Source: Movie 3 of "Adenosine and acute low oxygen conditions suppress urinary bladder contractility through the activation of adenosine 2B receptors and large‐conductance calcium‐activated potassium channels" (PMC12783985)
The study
The authors use whole mouse bladders, cannulated, filled and kept at 37°C outside the body, and isolated bladder muscle cells, to ask how adenosine signalling and low oxygen affect bladder muscle activity.

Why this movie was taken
It is part of the drug tests on whole-bladder calcium activity. The bladder is from a myh11-GCaMP6f mouse, with the calcium indicator in smooth muscle. Grey is widefield GCaMP6f fluorescence. The coloured relief is calcium event prevalence, the accumulated area and duration of extracted calcium events at each point; colour (spectrum) and height both show its value. Three panels: left, PSB 603 (500 nM, A2B adenosine receptor antagonist); middle, PSB 603 plus CADO (5 µM 2-chloroadenosine, a stable adenosine analogue); right, PSB 603 plus forskolin (5 µM, adenylate cyclase activator). Imaging was at 25.1 frames per second; the printed clock runs from 0 to 14.34 s. No scale bar is evident; a small field-of-view label is hard to read.

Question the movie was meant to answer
How do the amount and distribution of muscle calcium activity compare between the three conditions?

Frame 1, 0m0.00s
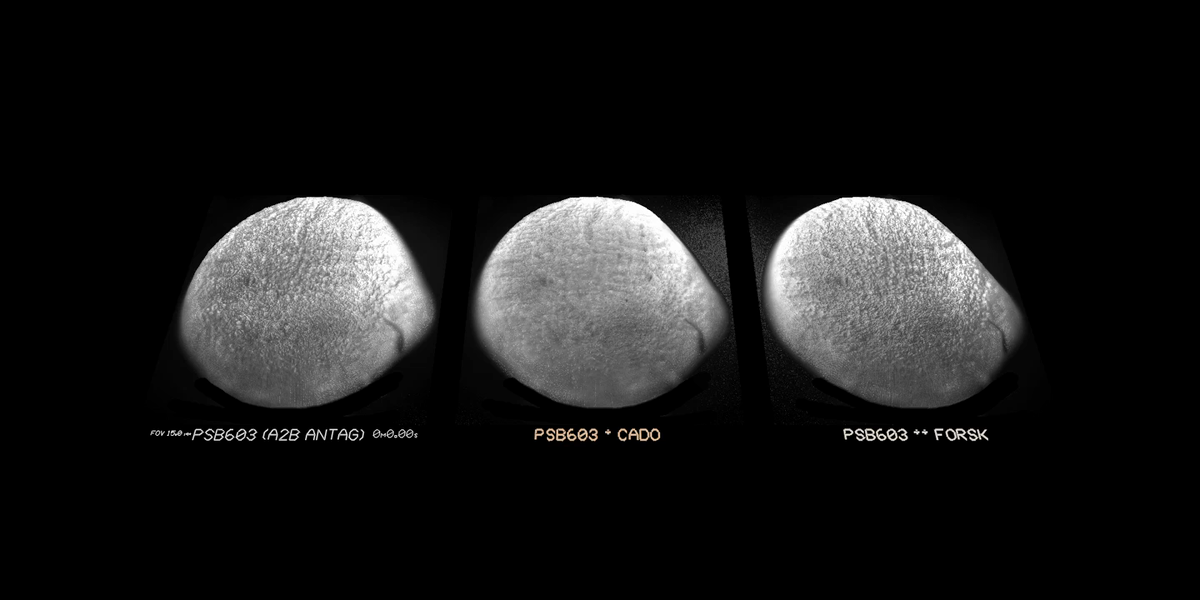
The filled bladder wall is a mesh of detrusor smooth muscle bundles around the lumen, here reporting cytosolic calcium through GCaMP6f. In detrusor generally, spontaneous action potentials open L-type calcium channels; calcium entry, with some store release, drives small local contractions, and coupling between cells lets activity spread along bundles. A2B receptors typically act through Gs to activate adenylate cyclase, and the resulting cAMP can quiet the muscle, partly by favouring potassium channel opening.

The three conditions test that chain. PSB 603 blocks A2B, so CADO should do little if it works mainly through that receptor, whereas forskolin activates the cyclase downstream of the block and should still suppress calcium events.

At time zero all three walls are distended and fluorescent, with a finely mottled surface that probably reflects muscle bundles and their varying calcium levels. The dark branch near the tapered end, probably a blood vessel toward the bladder neck, recurs in each panel, suggesting one bladder under successive treatments. The CADO wall looks smoother and the other two grainier, but focus or wall tension could cause that. No event relief has accumulated, and a single frame cannot separate resting fluorescence from calcium events, so the muscle's activity cannot yet be ranked.

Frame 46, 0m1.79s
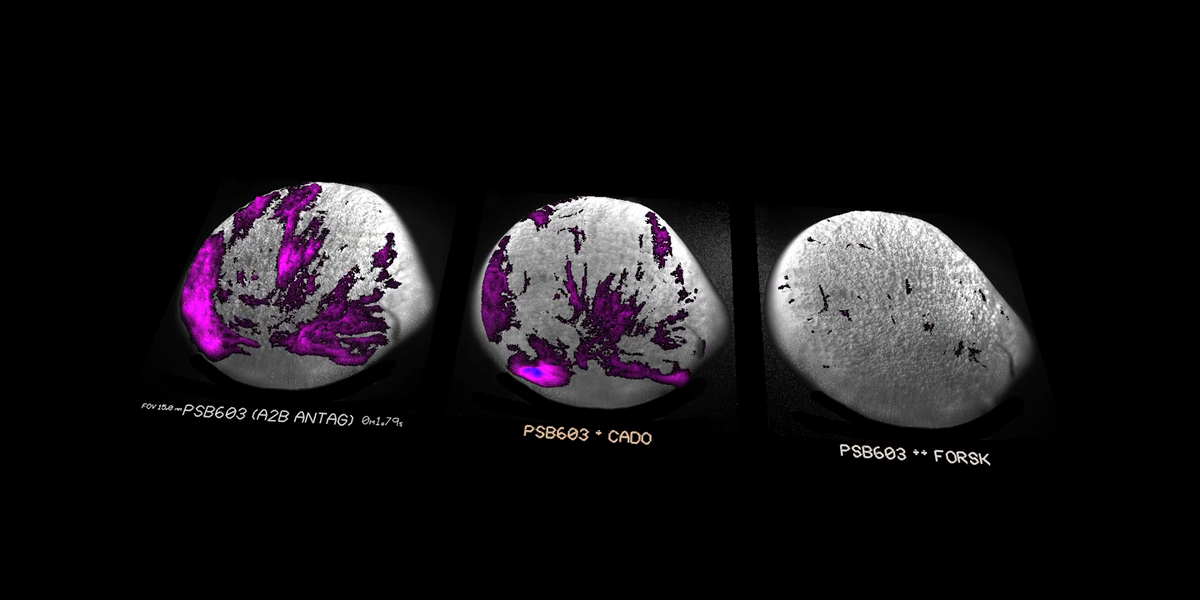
The detrusor fires in regional bursts under PSB 603, with or without CADO, but forskolin leaves only tiny, scattered calcium events. With PSB 603 alone, a few narrow patches are active by 0.32 s and bundles farther up the wall join by 1.1 s. From about 1.0 s a patch at the lower end of the margin opposite the neck grows, and activity fills that margin up to its upper part by 1.6 s. Meanwhile thin parallel strips beside the vessel lengthen away from it and merge into a fan by about 1.5 s. This suggests excitation running quickly along bundles and recruiting neighbours, probably through the gap junctions that carry detrusor action potentials between cells [PMC13134435]. Because the map accumulates, a lasting patch records past events, not sustained calcium.

The CADO wall starts sooner: the margin, its lower end and the fan are active by 0.4 s, and the lower end builds the highest prevalence by 0.88 s. It then nearly stops until about 1.3 s, when only neckward strips join. Activity now marks about 40% of the PSB 603 wall and 30% of the CADO wall, but one burst each cannot show whether CADO quiets the blocked muscle. Under forskolin, about 1% is marked; cAMP probably limits both triggering and spread, though under two seconds could still catch a quiet spell.

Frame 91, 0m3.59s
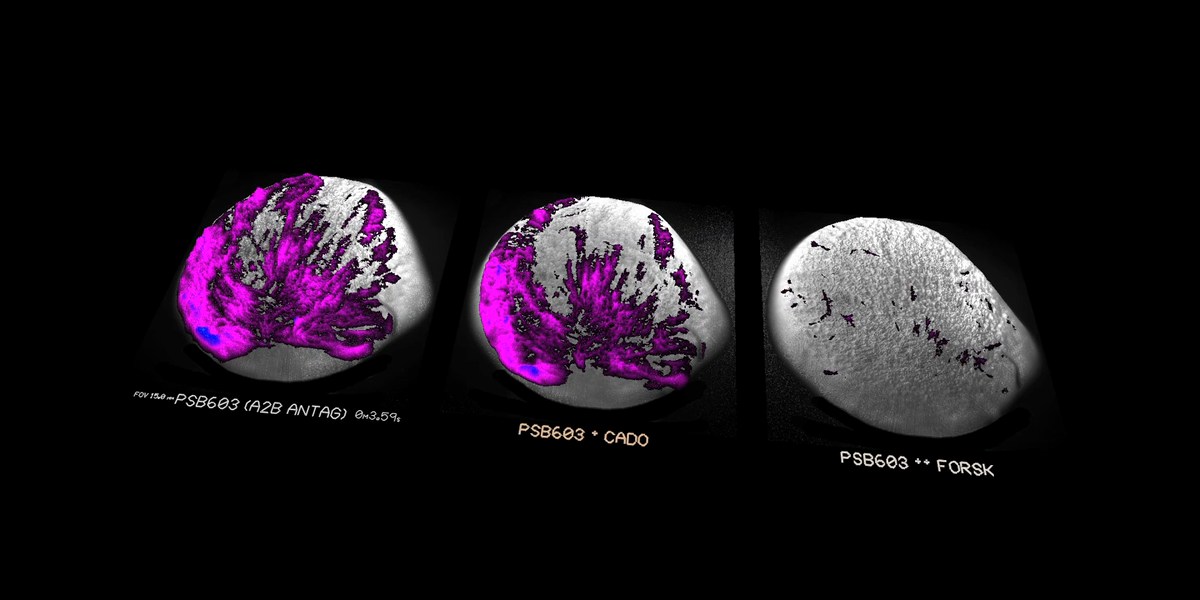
The detrusor under PSB 603, with or without CADO, is now firing again in bundles that were already active and recruiting the muscle between them. In the CADO wall, the region opposite the neck pauses until about 2.1 s. It then fires again, joining the most active patch and spreading inward by 2.7 s, and its prevalence climbs steeply by 3.0 s before levelling off. That gain on muscle already marked means renewed or prolonged calcium events, probably a fresh burst of action potentials. With PSB 603 alone, new strips appear in the upper neckward wall by 2.4 s, while the central and vessel-side bundles become nearly continuous, consistent with spread between coupled bundles. CADO still shows no clear suppression, though its upper wall remains largely silent.

Under forskolin, small events keep appearing, mainly in the neckward half, and a few sites gain slightly, but none grows into a regional burst. This makes a brief quiet spell less likely and fits cAMP limiting recruitment more than abolishing local calcium events.

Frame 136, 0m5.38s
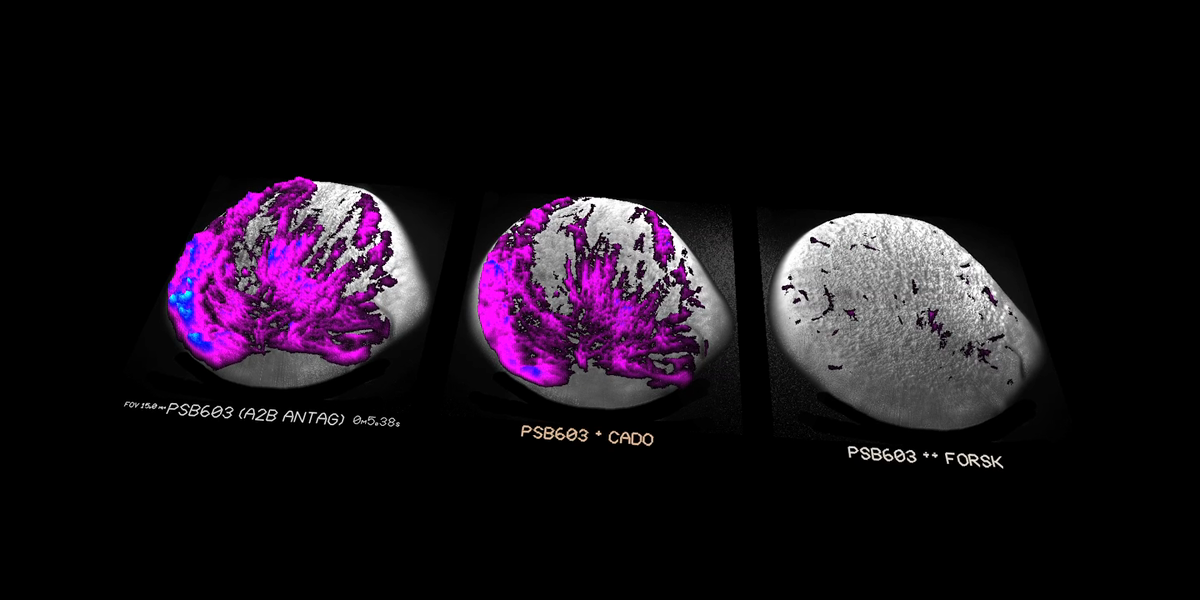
The detrusor under PSB 603 alone now re-fires mostly in bundles it has already used. After little change until about 4.2 s, a second focus builds midway along the wall opposite the neck by 4.46 s. It gains steeply through 5.1 s, then extends along that margin as its peak levels off. The central bundles gain too by 4.78 s, yet the active territory hardly widens. This suggests recurrent bursts in preferred, well-coupled bundles. In detrusor generally, potassium currents repolarise cells between spikes, which could help set the pauses, though prolonged calcium events would also add prevalence.

The CADO wall gains more modestly, in the fan, the margin opposite the neck and the upper neckward strips. PSB 603 alone now holds the highest peaks, reversing CADO's early lead; burst timing could explain that, so it is weak evidence of suppression.

Under forskolin, only small events are added, mainly near the upper neckward margin, while both other walls burst again. This strengthens the case that raised cAMP prevents regional recruitment.

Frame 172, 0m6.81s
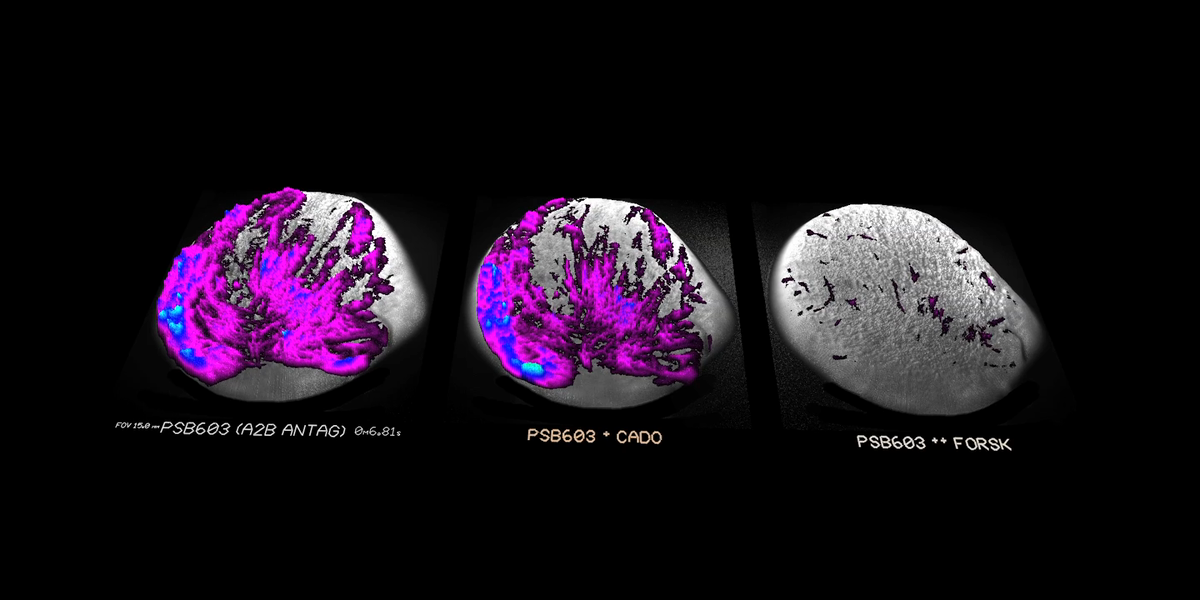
The CADO-treated detrusor now fires its own strong burst at the margin opposite the neck, in muscle that was already active. After little change until about 5.9 s, prevalence rises midway along that margin by 6.10 s. The gain extends along the margin by 6.33 s and builds to a peak at its lower end by 6.81 s. This order fits excitation passing between coupled bundles, though separate sites firing in turn could look the same. The peak now rivals those under PSB 603 alone, which weakens the earlier hint of CADO suppression and favours burst timing, as expected if A2B is blocked.

With PSB 603 alone, the margin that burst before 5.1 s now adds little, while a small central site gains by 6.10 s and the lower neckward muscle by 6.81 s. Activity has probably shifted to other bundles while the first recover.

Under forskolin, a few short strips appear, including mid-wall, but still do not recruit neighbours, consistent with cAMP limiting spread.

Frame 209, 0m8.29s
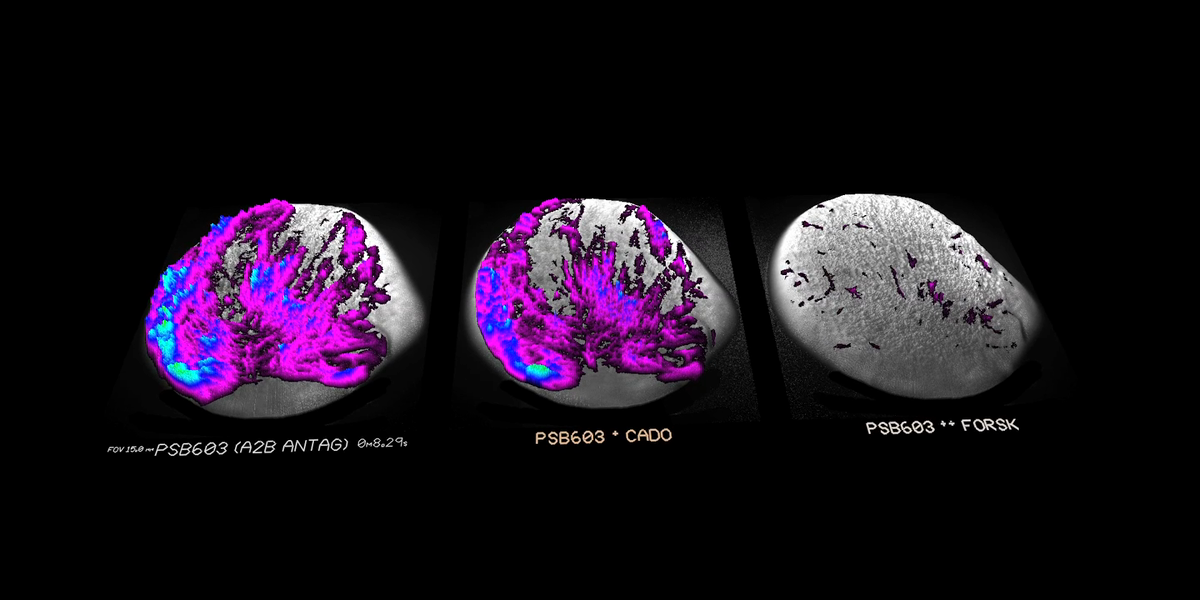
The detrusor under PSB 603 alone now fires another strong burst in the margin opposite the neck, about three seconds after that muscle's previous burst began. Central bundles and a small site low on the margin gain first, between about 6.8 and 7.1 s. The upper margin then climbs from about 7.2 s and is well up by 7.7 s. Gain is fastest at about 7.9 to 8.1 s, midway along and at the lower end, which reaches the highest prevalence so far, while muscle just inside climbs with it. The earliest gains lie far apart, so separate sites probably fire before the territory fills in, rather than one wave crossing it. This return supports the earlier idea that these bundles were recovering. A gain lasting about a second outlasts a single detrusor action potential, so it probably reflects a train of spikes across many coupled cells.

The CADO wall's marginal peak levels off after about 7.0 s, but the central fan and upper neckward strip gain from about 8.0 s. PSB 603 alone leads again, yet the lead follows whichever wall has just burst, so CADO suppression remains unproven.

Under forskolin, a few isolated events appear near the vessel and lower wall without recruiting neighbours, even as both other walls fire again.

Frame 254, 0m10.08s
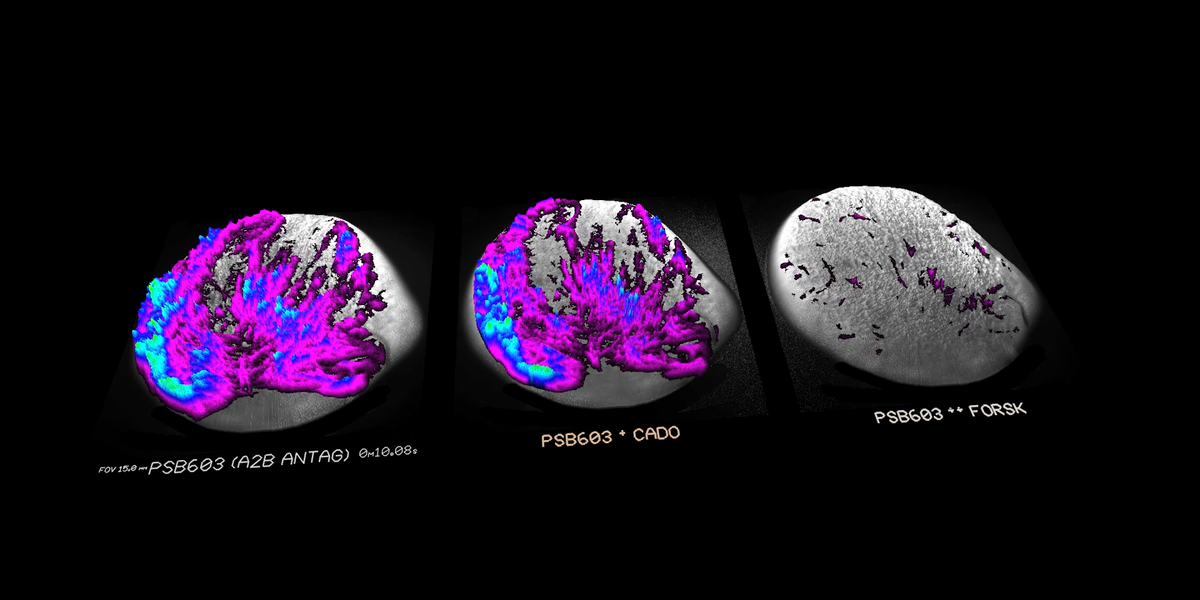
The CADO-treated detrusor now fires another burst in the margin opposite the neck, about 2.5 s after its last one began there. The central fan, already gaining, leads, with half its rise done by 8.4 s. The margin follows from about 8.4 s, gains fastest at 8.7 to 8.8 s along its middle and upper parts almost together, and levels off by about 9.1 s. The lower end, which peaked in the previous burst, gains less, so successive bursts seem to favour different bundles within one excitable region. The near-simultaneous rise along the margin fits rapid spread through coupled bundles, although several sites could fire together. This recurrence, at an interval no longer than under PSB 603 alone, argues against marked CADO slowing while A2B is blocked, though a subtler effect could escape such a short record.

Under PSB 603 alone, the marginal burst tails off while vessel-side central bundles and upper neckward strips gain by about 9.1 s. After a brief lull, the upper margin climbs again from about 9.5 s, possibly starting another burst.

Under forskolin, only isolated events are added, including in the lower wall. Local calcium release or entry evidently persists, but raised cAMP probably keeps it from triggering coupled bundles.

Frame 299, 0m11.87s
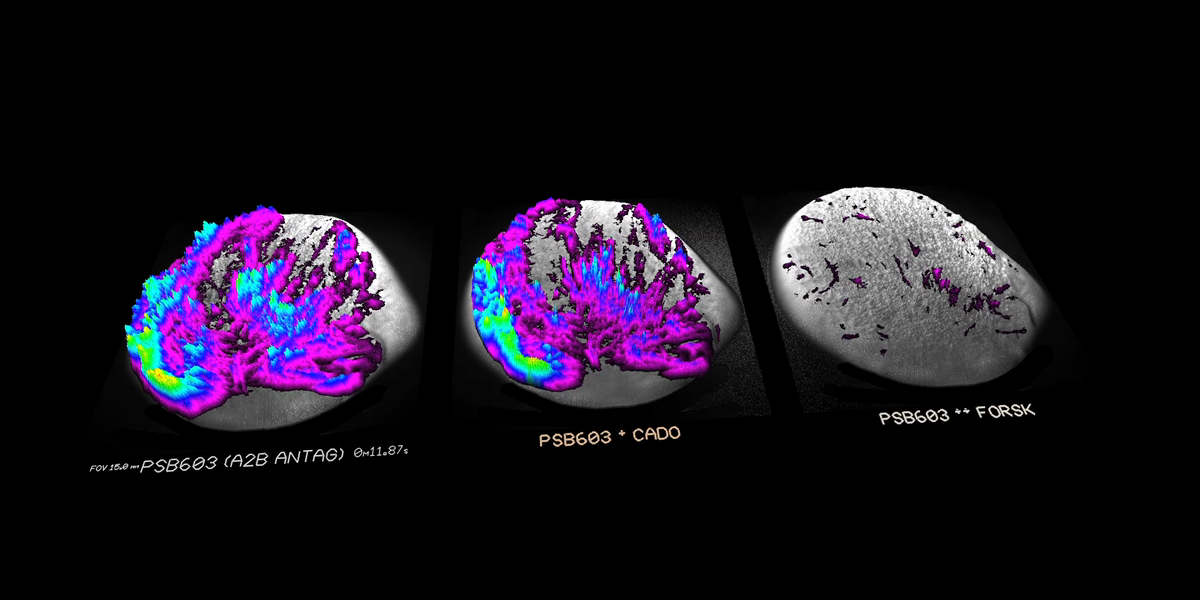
The detrusor under PSB 603 alone carries through the burst that seemed to be starting at 10 s. In the margin opposite the neck, prevalence climbs midway along from about 10.2 s, most clearly by 10.7 s. The lower end follows from about 11.0 s, reaching the highest values yet by 11.9 s. Central bundles fire sharply between 10.9 and 11.5 s. Counting the upper margin's earlier gain, the burst has moved from the upper to the lower end over about 1.5 s. This order suggests excitation reaching coupled bundles in turn, though separate pacemaking sites remain possible.

The CADO wall changes little until about 10.6 s, when the vessel-side muscle and the upper part of the margin begin to gain. The lower margin and central fan follow, fastest at 11.6 to 11.8 s, with the lower end still climbing at 11.9 s. The fastest marginal gain comes nearly three seconds after that of its last burst. The lower end, which gained little last time, now gains most, supporting the idea that successive bursts recruit different bundles. The repeated bursting further weakens the case for CADO slowing the blocked muscle.

Forskolin-treated muscle adds only a short neckward strip and slight gains near the vessel, so local events still fail to recruit bundles, probably because of raised cAMP.

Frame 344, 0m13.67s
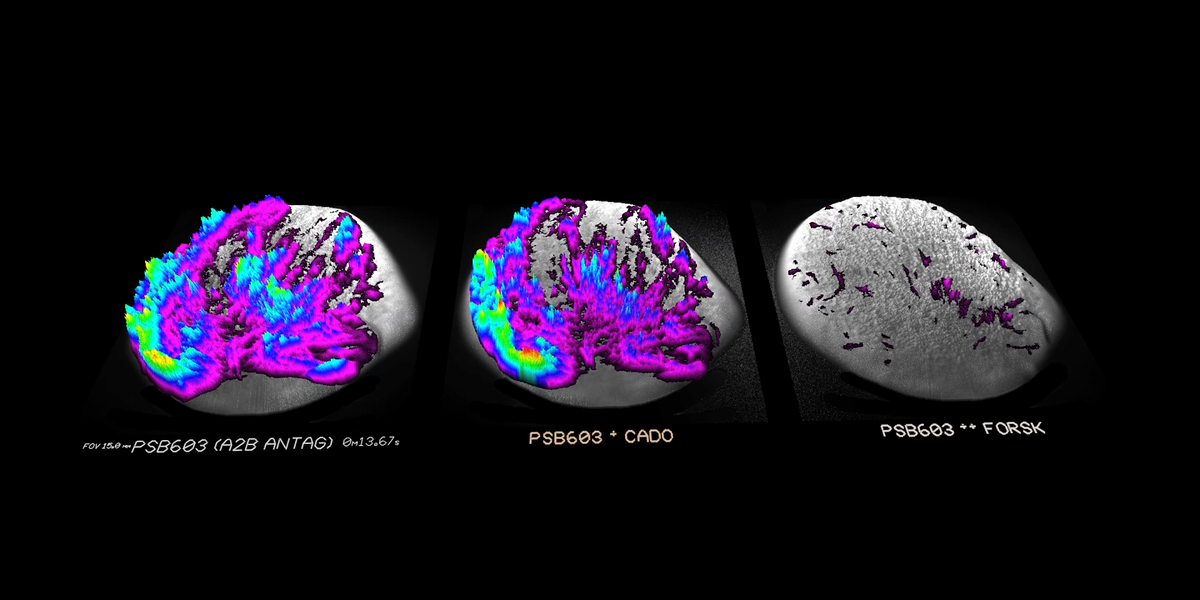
The detrusor under PSB 603 alone starts another burst after a lull of less than a second, while the CADO wall finishes the burst it had begun. In the CADO wall, the lower end of the margin opposite the neck and the muscle just inside it climb until about 12.3 s. Activity then passes to the upper margin, which gains mainly from 12.0 to 12.7 s, and to the upper neckward strip, before the wall falls quiet by about 13 s. The lower marginal peak matches or slightly exceeds any under PSB 603 alone. CADO has evidently not suppressed bursting in this blocked muscle, although its upper wall still has more silent gaps.

With PSB 603 alone, upper neckward strips and the upper margin gain from about 12.6 s, roughly three seconds after the upper margin led the previous burst. Lower neckward muscle and central bundles follow from about 13.0 to 13.7 s, while the lower marginal peak barely changes. The repeated interval suggests a recovery-limited rhythm, probably involving repolarisation and calcium clearance, with the entry site varying.

Forskolin-treated muscle adds small events in the upper wall and near the vessel, where neighbouring strips now cluster. They still do not form a regional burst, so raised cAMP probably keeps excitation below the threshold for spread.

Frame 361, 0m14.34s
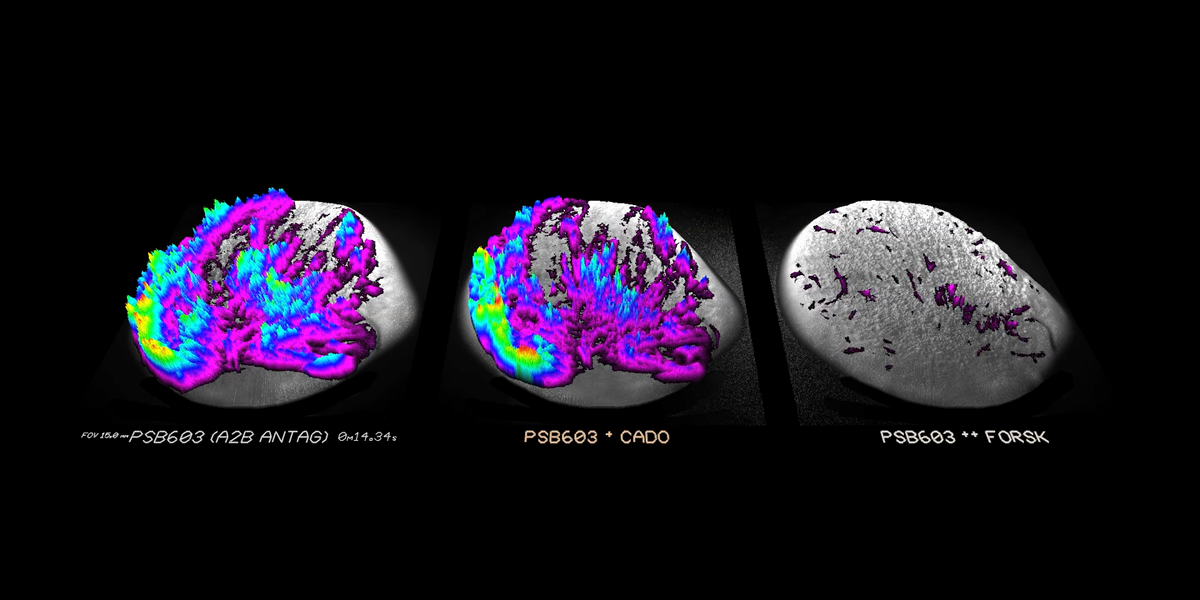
The detrusor under PSB 603 alone carries its latest burst into the middle of the margin opposite the neck. Prevalence there climbs from about 13.6 s to match or slightly exceed its earlier peaks, and muscle just inside gains by 14.0 to 14.3 s. The lower end adds only a little, so the burst again favours some bundles within the coupled region. The CADO wall also fires mid-margin, fastest at about 13.9 s and some 2.4 s after that muscle last peaked, and its central fan gains by 14.2 s.

Over the record, both walls burst repeatedly in similar territory. Events mark about three quarters of each wall, although summed prevalence is roughly a quarter lower with CADO, so a modest effect is possible. In the study's companion recording without the blocker, CADO left events on only about 7% of the wall, against about 80% at baseline. Against that, the activity here points to the A2B receptor as CADO's main route.

Forskolin-treated muscle adds little, reaching about 8% of the wall without a regional burst. The cAMP pathway evidently can still quiet this muscle below the blocked receptor, probably through potassium channel opening, as for A2B inhibition of rat bladder muscle [PMC5353659], and perhaps faster calcium uptake into stores. Run-down would be an alternative if forskolin came last.

